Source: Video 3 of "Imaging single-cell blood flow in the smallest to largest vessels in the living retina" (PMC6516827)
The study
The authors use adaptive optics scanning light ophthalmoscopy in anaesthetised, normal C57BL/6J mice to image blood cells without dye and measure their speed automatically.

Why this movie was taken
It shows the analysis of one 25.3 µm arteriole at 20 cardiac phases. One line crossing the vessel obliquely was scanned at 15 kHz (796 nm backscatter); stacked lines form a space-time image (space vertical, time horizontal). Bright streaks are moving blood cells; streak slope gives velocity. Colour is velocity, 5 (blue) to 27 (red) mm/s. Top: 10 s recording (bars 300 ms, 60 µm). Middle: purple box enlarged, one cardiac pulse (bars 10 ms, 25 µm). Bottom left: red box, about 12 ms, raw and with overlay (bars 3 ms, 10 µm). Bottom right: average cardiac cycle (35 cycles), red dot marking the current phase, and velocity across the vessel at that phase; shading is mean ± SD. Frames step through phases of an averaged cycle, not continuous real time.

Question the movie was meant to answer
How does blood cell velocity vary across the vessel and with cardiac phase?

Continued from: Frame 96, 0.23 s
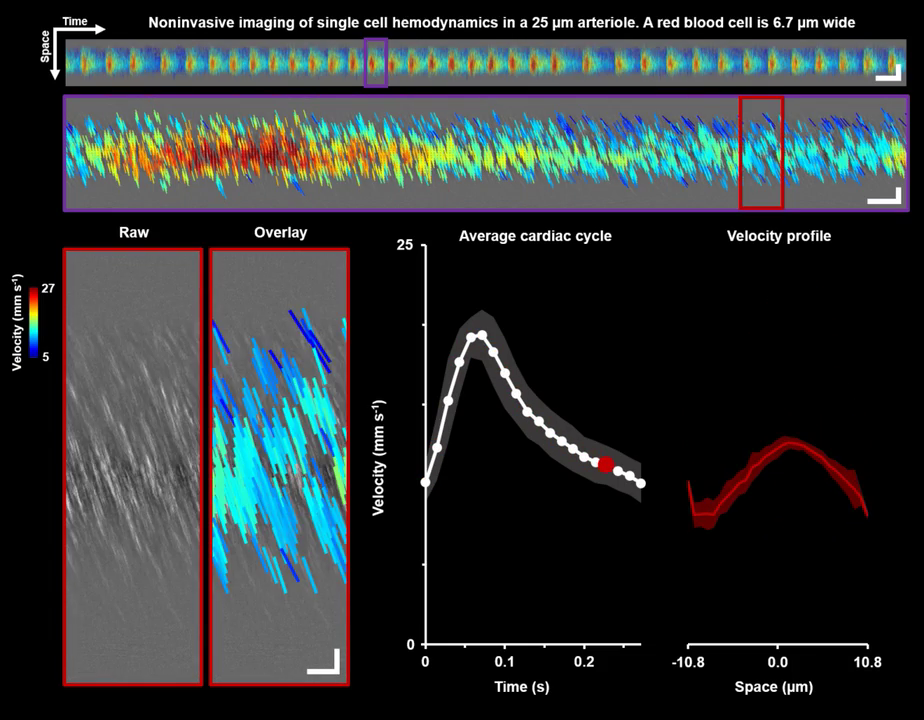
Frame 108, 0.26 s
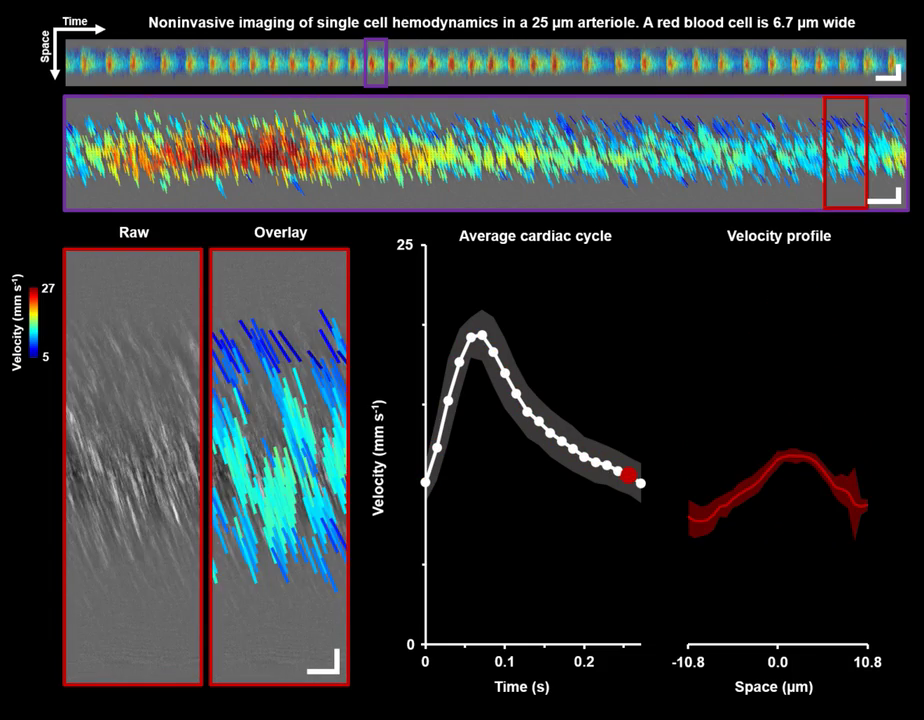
The arteriole is nearing end-diastole, with recoil of the upstream arteries probably still driving its cells. Mean cell speed falls from about 11.2 to 10.8 and then 10.6 mm/s, leaving roughly 5% of the systolic gain, so flow is settling to a substantial baseline rather than stopping.

Axial cells drop from about 12.6 to 11.8 mm/s, while the margins stay near 8–9. The outermost measured cells thus travel at about 0.7 of axial speed, where a parabolic, Newtonian profile would give roughly 0.3 if the measured centre is right. This strengthens the case for a blunted profile; red cells crowding the core probably contribute, as could the width of each cell, which spans several fluid layers. In rat retinal vessels, edge speeds also stayed above zero, and light gathered from slower layers above and below the axis was expected to flatten the profile further (PMC4465795).

In the example beat, tracks at one margin run at about 5–8 mm/s, against 11–14 near the axis; they recur along the sample, fitting real wall drag, although adjacent tracks partly re-measure the same cells. Just after this sample, some axial cells already speed up, because this beat, at about 0.24 s, is shorter than the average cycle.

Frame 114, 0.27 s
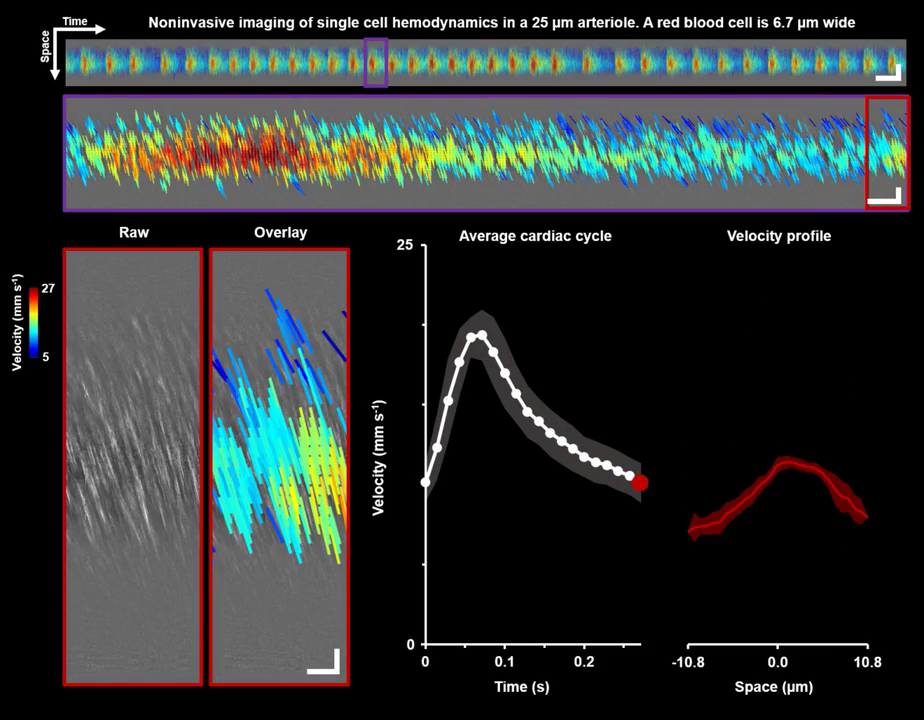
The arteriole has returned to end-diastole, closing the averaged cycle. Mean cell speed slips from about 10.5 to 10.1 mm/s, so the upstream reservoir has probably sustained roughly half of peak flow until the next beat. One full average cycle, 0.27 s, has now passed, so this is nearly the same phase as the start, and its match to the starting speed is no independent check. The cells rise to peak in some 70 ms but take about 200 ms to slow down, as expected if brief ejection is followed by gradual elastic drainage.

Axial cells fall only from about 11.8 to 11.4 mm/s and the margins to about 7–8, or 0.62–0.70 of axial speed. The profile is thus no clearly blunter or sharper than in the previous phase, but still well above the parabolic 0.3 at that position.

In the example beat, the next systolic upstroke is already arriving: axial cells go from about 12 to 16–20 mm/s within 12 ms. This beat is short, so its samples span about 0.24 s, stretched over the longer average cycle. Cells along one flank speed up with them, fitting viscosity-dominated flow, while sparse tracks at the other margin stay near 5–9, too few to show whether that side lags.

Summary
Each heartbeat drives red blood cells through this arteriole as a pressure pulse, while drag at the wall slows the outer cells. At 0.00 s (end-diastole), mean cell speed is about 10 mm/s. The systolic upstroke raises it to 17.7 mm/s by 0.04 s and to a peak of 19.4 mm/s at 0.07 s. Axial cells then reach nearly 22 mm/s and the outermost measured cells about 13.

Speed falls to 17.0 mm/s at 0.10 s and about 12.3 mm/s at 0.18 s, then is back near 10 mm/s at 0.27 s, one full average cycle later. Cells therefore speed up in some 70 ms and slow over 200 ms. Single beats climb more steeply than the average, up to nearly 5 against 2.9 mm/s per 14 ms, because beats of unequal length blur together. This fits brief ejection followed by gradual recoil of larger upstream arteries, although neither pressure nor upstream vessels were measured. In a vessel this narrow, viscosity should make all layers follow the pressure gradient almost together, which fits the nearly proportional rise and fall across the lumen. Flow never stops.

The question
Cells travel fastest near the axis and slower toward both margins at every phase shown. The cardiac pulse nearly doubles speed throughout the profile without greatly changing its shape. Axial cells go from about 11.5 to 22 and back to 11.4 mm/s; margins go from 7–8 to 13 and back. The profile is blunter than a parabola: the outermost measured cells run at roughly 0.6–0.7 of axial speed, against 0.3 expected about the measured centre. Some of this probably comes from cell width and from light gathered above and below the focal plane (PMC4465795).

The movie answers clearly for the measured lumen of this one arteriole (0.00, 0.04, 0.07, 0.10, 0.18 and 0.27 s). It answers only partly for the wall, where cells are sparsely sampled, neighbouring tracks overlap and the last 2 µm is missing.

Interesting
First, the fastest cells run about 2 µm off the measured centre through most of the cycle. Uneven cell packing from an upstream branch could cause this, as branching channels skew cells and speeds in opposite directions (PMC4065105), or a misplaced centre could. I am confident of the offset, not its cause. Mapping the wall and scanning several distances below a branch would test it.

Second, the outermost cells run at about 0.60–0.62 of axial speed at peak, but 0.62–0.71 at end-diastole. In the full 10 s record the ratio is about 0.67 in slow flow and 0.54–0.59 in fast flow, at both margins. Red cell packing might depend on shear, making slow flow blunter. Confidence is moderate in the difference and low in the cause, because margins are sparse and few tracks slower than 5 mm/s would be counted. Altered haematocrit would test it.

Third, the beats are uneven, and end-diastolic speed depends on their spacing. Over the 10 s, intervals under 0.26 s end near 11 mm/s, and the three longest (0.37–0.38 s) near 9 (rank correlation −0.82, 35 intervals). Longer runoff of the upstream reservoir would do this. It is not the whole story: at equal times after the peak, closely spaced beats still run about 0.7–1 mm/s faster, so pressure or vascular tone may differ too. I am confident of the relation and unsure of the cause of the rhythm, which could be breathing or anaesthetic depth. Simultaneous ECG, respiration and arterial pressure would test it.

